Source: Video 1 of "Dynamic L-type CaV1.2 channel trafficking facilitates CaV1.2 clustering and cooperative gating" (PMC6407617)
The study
The authors express fluorescently tagged CaV1.2 channels in tsA-201 cells (a human embryonic kidney-derived line) and use live imaging, cytoskeletal drugs and electrophysiology to study where the channels are and how they function.

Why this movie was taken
It is the basic live recording of the channel at the cell footprint in a control (vehicle-treated) cell. The cell was transfected with the rabbit CaV1.2 pore-forming subunit tagged with monomeric tag-RFP (red), plus untagged β3 and α2δ subunits. Red marks the channel; there is no separate membrane or organelle marker. TIRF microscopy excites only about the first 100 nm above the coverslip, so brightness can depend on both the amount of channel and its distance from the glass. Single panel, room temperature. The printed clock runs from 0 to 199.60 s; the methods give 5 Hz acquisition, but about half the file's frames appear to be repeats, so distinct images may be about 0.4 s apart. Playback 20 frames per second. Scale bar 10 µm.

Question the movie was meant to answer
How is CaV1.2 fluorescence distributed at or near the surface membrane of a live cell, and what, if anything, happens to it over time?

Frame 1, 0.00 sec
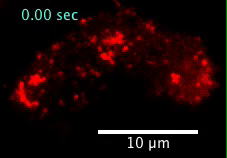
The tsA-201 cell is building L-type calcium channels it normally has little of. The tagged CaV1.2 subunit forms the voltage-gated pore. In other work, β subunits such as β3 promote the channel's exit from the ER and tune its gating, and α2δ raises surface expression and current. Channels reach the plasma membrane in vesicles, may cluster or diffuse there, and leave by endocytosis. The recording asks whether the channel population near the membrane stays put, moves, or turns over in an undrugged cell.

At this first moment CaV1.2 is distributed very unevenly across the roughly 20 µm, arched footprint. Many discrete puncta, most well under 1 µm across, are scattered through it. Larger aggregates 1–2 µm wide sit in the middle, and a curved band hugs one tip. The opposite lobe instead carries a diffuse haze with spots embedded in it, perhaps dispersed surface channels or channel in ER lying close to the membrane. The puncta could be surface clusters, or vesicles and endosomes just beneath the membrane; without a membrane marker, one frame cannot separate them. The dark concave side may be uncovered glass or membrane lifted out of the evanescent field, so darkness there does not prove the channel is absent. Movement will be the first useful discriminator.

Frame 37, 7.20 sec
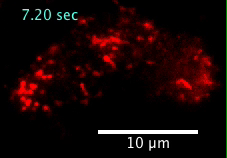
The cell holds its CaV1.2 in at least two behaviours: a mobile, reshaping pool and a steadier punctate one. At the bright tip, the curved band breaks up over the first few seconds into a cluster of separate puncta and short bars. In the hazy lobe, a compact aggregate about 1 µm across draws out into a bent rod of about 1.5–2 µm. Between the tip and the middle aggregates, a small spot gives way to a rod just over 1 µm long by about 5–6 s.

Such rapid elongation argues against these being only static surface clusters. They are probably tubular or vesicular carriers, or endosomes, under the membrane, pulled by motors along the cytoskeleton. Tubules tilting into the evanescent field, or vesicles lining up, could look similar. Meanwhile several small puncta barely move, so they may be surface clusters or tethered vesicles. No clear insertion or removal of channels is resolved yet.

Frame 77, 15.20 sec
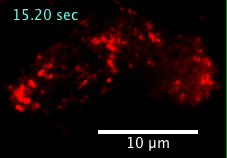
The cell keeps remodelling its mobile CaV1.2 pool while much of the punctate pool holds its position. The rod in the hazy lobe is short-lived: by 8.8 s only a compact spot remains near one of its ends, and that spot persists. The carrier may have retracted, split or tilted out of the evanescent field. No spreading burst of signal marks a fusion, so channel delivery is not shown.

Between the tip and the middle, a rod-like carrier repeatedly changes angle, stretches to nearly 2 µm around 12.8 s, then appears short and tilted again, all within a small area. That would suit a tubule tethered or pulled at points along the cytoskeleton, although successive carriers could look alike. The middle aggregates become linked by a chain of puncta by 13.6–15.2 s, and the tip puncta pack more tightly, so local exchange or regrouping is likely. Small puncta near the outer edge and in the mid-cell barely shift, consistent with anchored channel clusters or docked vesicles.

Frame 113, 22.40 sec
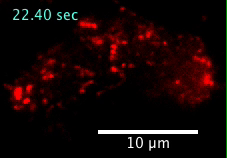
The cell pulls a CaV1.2-carrying compartment out of its middle aggregates and moves it toward the outer edge. One end of the aggregate first condenses, at about 17.6 s, then extends a bright arm by 18.8 s that stays attached through 20.0 s. The arm bends at its far end by 21.2 s, and by 22.4 s it is a separate rod almost 2 µm long, lying along the convex margin, with a smaller remnant left behind. This stretch, turn and detachment over roughly 5 s suggests a motor-drawn tubule parting from an endosome or Golgi-derived compartment, possibly switching tracks. A gap that only tilted out of the evanescent field would look alike. The rod stays compact, so no fusion is shown.

Near the concave edge, a faint curved strand grows clearer and reaches about 3 µm, probably a thin tubule or carriers following one track. The tip cluster opens into separate puncta, so its earlier packing was temporary. The compact spot in the hazy lobe briefly elongates, then rounds up in place.

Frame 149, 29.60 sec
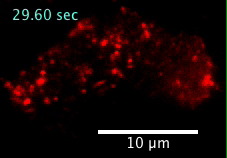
The cell keeps moving and dividing its CaV1.2 carriers, with pauses between short runs. The rod that left the middle aggregates rests at the convex margin until 24.8 s, gathers into a bright blob at its tipward end by 26.0 s, then stretches along the margin toward the tip by 28.4–29.6 s. It dims as it lengthens, probably from thinning or tilting out of the evanescent field; no spreading halo shows fusion. Its remnant condenses and shifts back toward the aggregates, while their chain loosens.

Near the concave edge, the tipward end of the faint strand gathers into a bright compact piece at 22.8–23.6 s while the rest dims. Its lobeward part stays faintly visible, and a dim streak lies along the same line again by 27.2–28.0 s, so the tubule or its track outlasts each carrier. Nearby, a bent rod stretches to nearly 2 µm at 26.4 s, and by 26.8 s a clear gap separates an upright stub from a level rod just over 1 µm long. This looks like fission of a tubule under tension. In the hazy lobe, an edge band breaks into spots, but the haze and the compact spot persist, suggesting slower-changing pools.

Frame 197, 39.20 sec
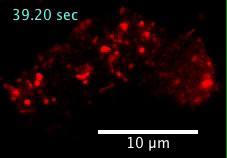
The cell sorts its CaV1.2 compartments by pulling and pausing rather than by steady drift. Near the concave edge, two adjacent puncta separate: one stays put while the brighter one moves about 0.7 µm away by 32.8 s, slows, then jumps a similar distance after 37.6 s. This stop-and-go pattern suits a motor-driven vesicle better than free diffusion.

Between the tip and the middle, the rod that had split off appears to reverse. It slides back about 1 µm by 30.4 s and meets what is left of its stub by 30.8 s. Together they form a U at 31.2–34.4 s, which breaks into spots at 35.2 s and gathers by 36.0 s into a bright bar against the dim patch beside it. So the division is soon followed by renewed contact between the pieces, perhaps with refusion, and then by docking with or fusion to an endosome.

The concave-edge strand is continuous again over about 3 µm at 31.2–36.0 s, before its lobeward part fades, which suits a tubule that refills or settles back toward the glass.

The convex-margin rod fades to a dim streak without a spreading halo, so exocytosis is not shown. A blob brightens in the middle by 39.2 s, perhaps a carrier rising toward the glass. The lobe's haze persists.

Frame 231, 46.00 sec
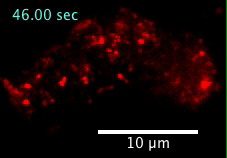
The cell sends one CaV1.2 carrier toward the tip and pulls apart a middle aggregate. The bright bar I thought might be docking or fusing with the dim patch stretches tipward at 40.4 s, separates by 41.6 s and travels at roughly 0.5 µm/s before stopping near 44 s, about 2 µm from its start. It then shortens and swings upright while the patch stays behind. Temporary contact, or budding from that patch, now fits better than complete fusion. Speed and directed path suggest a motor, probably on microtubules.

The middle aggregate is compact until 40.4 s, but by 41.6 s it has stretched into a bent body with a thin strand toward the convex margin. By 42.4 s a brighter part lies nearer the margin and a small remnant lies inward. The arched strand persists to 46.0 s, consistent with a membrane tubule, though carriers sharing a track could look alike.

The concave-edge rods and the lobe's bright spot hardly move, so the remodelling is local.

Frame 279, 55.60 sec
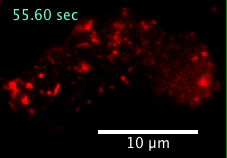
The cell brings two CaV1.2 compartments together while it divides another. Between the tip and the middle, a bright punctum closes on the dim patch beside it by 47.6 s, overlaps it by 49.2 s, and the pair becomes one compact body by 50.8 s that lasts to 55.6 s. This contact outlasts the earlier one, so stable docking or endosome fusion is more plausible here, although overlap below the resolution limit would look alike.

The carrier sent tipward swings upright, shifts about 1 µm in all, mostly early, then holds while a punctum settles at its foot.

The middle aggregate slowly stretches into a bent rod through 54.0 s. By 55.6 s it has given way to a bright piece at the convex margin, another just inward, and a thin separate bar. Such a quick split after slow stretching suggests a tubule under tension from motors, with material perhaps sliding along the arched strand. The concave-edge strand also gaps into two puncta by about 50 s, by fission or local lifting. The lobe's haze and main spot persist.

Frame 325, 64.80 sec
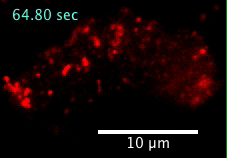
The cell now reverses one of its CaV1.2 carriers, sending it from the tip side back toward the middle. The upright rod holds through 58.4 s, jumps about 1 µm inward by 60.0 s, pauses to 63.2 s, then steps a similar distance by 64.8 s, retracing much of its earlier tipward trip. The punctum at its foot stays behind, so the two were probably not joined. Reversal with pauses suggests opposing motors, perhaps kinesin and dynein on microtubules, and shows that a trip toward the tip need not end in delivery.

At the tip, separate puncta line up by 60.0 s into a straight beaded row about 4 µm long, which clumps by 64.8 s. They may share a cytoskeletal track or a beaded tubule. The compact body I thought might be fused loosens at 58.4 s, then leaves a bright part with a dim punctum beside it, so lasting fusion is less certain. The convex-margin piece feeds into, or uncovers, a dim 2 µm streak. The lobe's haze persists.

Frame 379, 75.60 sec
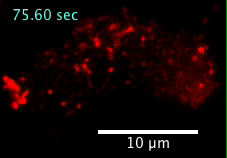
The cell sends a thin CaV1.2 carrier on a fast run into its tip. At the convex margin, the dim streak gathers into a compact body by 68.4 s, and by 70.4 s a narrow rod extends from its tipward side. The rod is separate by 70.8–72.0 s, then covers about 4 µm between 72.0 and 74.0 s, roughly 2 µm/s, keeping its shape and heading. Motor transport is much likelier than diffusion. It touches the bright tip cluster at 74.4–74.8 s and can no longer be told apart from it by 75.6 s. So this carrier reaches the tip; whether it fuses with compartments there or only joins the crowd is not resolved, and no halo is seen.

The returning carrier meets the body on its inward side by 68.4 s, and together they form an arch. At 70.0–71.2 s an arm stretches from the combined body to the elongated aggregate near the convex margin, and by 72.8 s the link and the body break into several puncta, so contact again precedes division. The middle aggregate also breaks up, and a rod about 2 µm long points toward the margin by 75.6 s.

One punctum near the tip stays put throughout, consistent with an anchored channel cluster or docked vesicle.

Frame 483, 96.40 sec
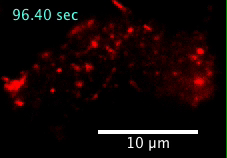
The cell sends a CaV1.2 carrier out past its convex margin. A short streak appears just inside the margin by 87.2 s and lingers there to 89.6 s. It then runs outward without a break, lengthening to nearly 2 µm, fastest at 90.0–91.2 s (about 0.9 µm/s), and from about 92 s it only creeps further out, lying beyond the margin by 92.8–96.4 s. It is probably motor-driven along a thin protrusion whose unlabelled membrane we cannot see. The rod stays compact, so delivery to the surface is not shown.

The rod that pointed toward the margin at 75.6 s gathers into a punctum by 79.2 s, which then holds. From the middle puncta, one separates by 79.2 s and advances about 1 µm tipward in steps, with a pause from 86 to 93 s. The tip cluster compacts and leaves a punctum apart.

In the lobe, the persistent spot enlarges and brightens by 92.8–96.4 s, through added channel or closer approach to the glass. The near-tip punctum barely moves, still fitting anchoring.

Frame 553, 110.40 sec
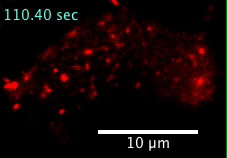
The cell moves a CaV1.2 carrier toward the tip and then parks it. A mid-cell punctum covers about 1.4 µm by 100.8 s, slowing as it goes, and barely shifts after 103.2 s. It also becomes brighter and rounder, so a motor-driven vesicle may have come closer to the glass and tethered there. It stays compact, with no sign of fusion.

Nearby, a dimmer body appears by 100.8 s and edges up to a nearly motionless punctum, touching it by 110.4 s. Anchored puncta may thus act as meeting points for carriers, though overlap could look alike.

At the tip, the cluster shrinks as a piece separates and stretches along the margin, and faint haze appears beside it. Some channel may be dispersing, or membrane may be settling toward the glass.

A beaded strand spans about 2.5 µm to the concave edge, then gaps, like earlier tubules. The lobe spot is brightest near 98–103 s and dips only slightly by 110.4 s, staying about a third brighter than before 92 s. Channel has therefore gathered there, or the compartment now sits closer to the glass.

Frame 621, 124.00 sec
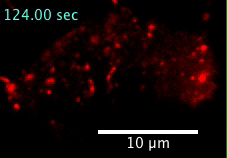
The cell restarts a CaV1.2 carrier that I described as parked, so its stop was a pause. By 112.8 s it has moved about 1.1 µm tipward to the nearly motionless puncta, where the dimmer body had also gathered. They form a cluster by 115.2–117.2 s, then resolve into a short bar and a separate punctum by 121.6 s. Contact is clear and exchange possible, but complete fusion is not supported.

A punctum at the concave edge, still until about 114 s, covers about 2 µm toward the middle, fastest at 115.2–116.0 s (roughly 1 µm/s), then dims and stops. Run-then-hold again suggests motors alternating with tethering. Nearby, fragments join or lift into view as a bright strand about 2 µm long.

A different punctum, at the concave side of the tip, falls to less than half its brightness by 115.2 s and recovers in place by 119.2 s, probably a tethered vesicle bobbing in the evanescent field, although channel exchange is possible. The lobe's main spot stays bright, rising slightly again near 121 s, while its haze persists.

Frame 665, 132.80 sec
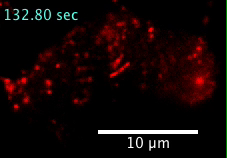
The cell sorts a CaV1.2 strand near the concave edge into two aligned carriers. The single strand thickens by 125.6 s, hooks outward by 127.2 s, and by 128.4 s is two nearly parallel rods, about 1.6 and 2.3 µm long, that hold their angle to 132.8 s. Tubule fission, or a second tubule sliding or tilting into the evanescent field, would both fit; the shared angle suggests neighbouring microtubules.

Meanwhile the bent tubule on the tipward side fades and fragments from 127.2 s, leaving a short dash and a faint lower arc. At the convex margin a punctum appears by 127.2 s, moves about 0.8 µm tipward, then stops by about 131 s, another run and hold.

A mid-cell blob becomes part of a broader hazy patch by 129.6–132.8 s. It lacks the abrupt flash and spread of a fusion event, so clustering carriers or membrane nearing the glass are likelier. The near-tip punctum remains anchored, and the lobe's main spot dims again while its haze persists.

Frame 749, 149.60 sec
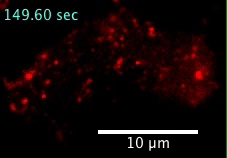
The cell sends two CaV1.2 carriers toward the lobe. The longer of the aligned rods slides and turns about 2 µm by 138.4 s, shortens to a punctum by 141.2 s, then holds through 149.6 s, while its partner merely shortens in place, so the two were separate or separable compartments. Meanwhile a thin streak grows from the arc fragments on the tipward side at 136.4–136.8 s and separates by 138.0 s. It travels lobeward along the concave edge, about 4.5 µm by 146.8 s, at up to roughly 1 µm/s with a pause at 142.4–144.0 s, then dims from view. Motor runs with pauses, one ending in tethering, would explain both paths, though the faint streak is less certain late in its run.

Near the tip, CaV1.2 carriers regroup. Puncta at the convex margin gather, stretch into a pair at 144.0 s, and form one bright body by 146.8–149.6 s. Just inward, two touching puncta become a single body by 146.8 s, which then dims. Endosome fusion or close docking would both fit. The tip cluster itself thins to a dim band, by carriers leaving or membrane lifting; no halo indicates exocytosis. The lobe's main spot brightens and lengthens, then rounds up, while its haze persists.

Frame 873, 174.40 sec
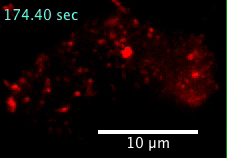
The cell now carries CaV1.2 inward over the longest path yet, from the tip side to the middle. The bright body near the tip stretches into a chain along the convex margin by 153.6 s and gathers about 2 µm inward by 157.6 s. By 160.0 s it has become two pieces. The leading one travels about 7 µm from 157.6 to 170.4 s, averaging roughly 0.55 µm/s and reaching about 0.9, which fits sustained motor transport, perhaps by dynein. By 174.4 s it and a slow mid-cell body have become one large, bright, round body. Endosome fusion or tight docking would both fit; inward transport argues against simple delivery to the tip. The piece left behind fragments and dims.

A rod separates from the concave-edge strand by 166.4 s and moves nearly 2 µm tipward, so traffic runs both ways.

The lobe's main spot is lost abruptly between 163.6 and 164.8 s, leaving a faint spot just beside it. Its signal goes without spreading into the haze around it, and a spot lies almost exactly there again by 172–174.4 s. The compartment most likely lifted from the glass and settled back, although departure and replacement would look similar.

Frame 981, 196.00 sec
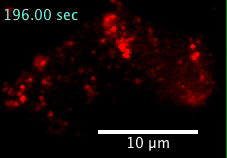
The cell takes apart the large CaV1.2 body it had just assembled in the middle, and may release channel at one site in the lobe. The body turns blocky by 181.6 s, is two touching lobes by 185.2 s, and by 192.4 s two bright bars lie side by side with a thinner rod; all crowd together again by 196.0 s. Repeated separation favours docked compartments over the complete fusion I considered, although a fused endosome drawn into tubules remains possible.

In the lobe, the main spot does not simply vanish. From 181.6 to 184.0 s its peak falls to about a third while its signal spreads from about 0.7 to 1.1 µm radius with little loss of total, then fades into the haze by 186 s. That is what fusion and lateral diffusion in a flat membrane would give; breakup into tiny vesicles could look alike.

A rod 2–3 µm long forms at the lobe's inner border and runs about 2 µm along the convex margin toward the middle at 185.6–187.6 s, near 1 µm/s, then disappears without spreading. The margin aggregate nearly doubles in brightness after 188.8 s as the protrusion's signal, low since 182 s, also recovers, so membrane nearing the glass is likely.

The tip body disperses, and a beaded row about 3 µm long forms near the concave edge.

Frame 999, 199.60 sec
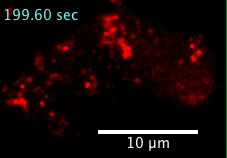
The cell ends the recording still pulling CaV1.2 carriers out of larger compartments. At the convex margin near the tip, a round body puts out an arm by 196.4–196.8 s, which stretches into a beaded strand by 197.6 s. By 198.4 s a compact bright piece has parted from it toward the middle, about 1.8 µm from the body's former bright spot, leaving a dimmer remnant. It slows briefly, then moves on and lengthens along the margin, about 2.7 µm away by 199.6 s. The stretch and detachment within about 2 s suggest a motor-drawn tubule undergoing fission.

In the middle, the crowded bars merge into one elongated body, again consistent with docking or a reshaped endosome. At the tip, puncta gather into a branched bar. In the lobe, one spot resolves into two by 196.8 s.

Two puncta near the tip barely move, and the lobe's haze persists. Over 200 s, then, CaV1.2 occupies a mobile, remodelling pool, probably largely vesicular and tubular, alongside steadier puncta and haze; the lobe spot that spread as it disappeared at 181.6–184.0 s is the one good candidate for surface insertion.

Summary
The cell keeps tagged CaV1.2 near the glass in a rapidly remodelling pool of rods, strands and clusters, alongside steadier puncta and a diffuse haze in one lobe. Channels made in the ER travel in membrane carriers to and from the surface; the carriers here are probably vesicles and tubules, moved by motors and paused by tethers.

By 17.6–22.4 s a rod draws out of the middle aggregates. At 26.4–26.8 s a stretched rod splits in two, and the pieces meet again by 30.8 s. Around 41.6–44 s a carrier runs tipward, and by 60–64.8 s it returns. A rod covers about 4 µm between 72.0 and 74.0 s, roughly 2 µm/s, and reaches the tip cluster. From 157.6 to 170.4 s a body travels about 7 µm inward. By 174.4 s a large middle body has assembled, which divides by 185.2 s and regroups. At 181.6–184.0 s a lobe spot spreads into the haze around it, and at 185.6–187.6 s a rod runs from the lobe's border toward the middle. Some puncta hold for tens of seconds. The haze persists; it loses roughly a fifth to a quarter of its brightness, mostly in the first 20 s, perhaps from bleaching or a small focus change.

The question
The movie answers this partly. It clearly shows that CaV1.2 near the membrane is uneven and dynamic: puncta, aggregates and haze are present at 0.00 s, and the bright structures are rearranged at 29.60, 75.60, 132.80 and 199.60 s. Directed runs at 41.6–44 s and 72.0–74.0 s, and rod formation at 17.6–22.4 s, show that much of the bright signal is mobile.

It does not show which signal is in the plasma membrane. Without a surface marker, docked vesicles, endosomes and ER can resemble surface channels, and height changes can resemble arrival or loss. One disappearance, at 181.6–184.0 s, widens with little loss of total signal, as membrane fusion would; several others lose their signal in place. Retrieval is not resolved, and a single cell cannot establish how typical this is.

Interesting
1. Carriers repeatedly touch and then separate (26–36 s, 49–65 s and 174–196 s). This could be docking with limited exchange, or endosomes fusing and dividing. I am confident of the contacts but unsure of exchange. Photoconverting CaV1.2 in one body, with Rab5, Rab7 and Rab11 markers, would test this.

2. The lobe stays hazy, most long runs lie outside it, and the one spreading spot is inside it. The haze may be dispersed surface channel fed by such events, or ER, or the membrane may simply lie closer to the glass. The contrast and the spreading are clear; their cause is uncertain. A pH-sensitive extracellular tag, an ER marker and a membrane dye would separate these.

3. Carriers run, pause and sometimes reverse (41–65 s), at about 0.5–2 µm/s. In HL-1 cells CaV1.2 lies along microtubules and, at the cortex, actin (PMC6135870). Kinesin and dynein may compete here, with tethers or actin setting the stops. Directed transport is likely; motor identity is a guess. Labelled microtubules, nocodazole, dynein inhibition and automated tracking would test it.

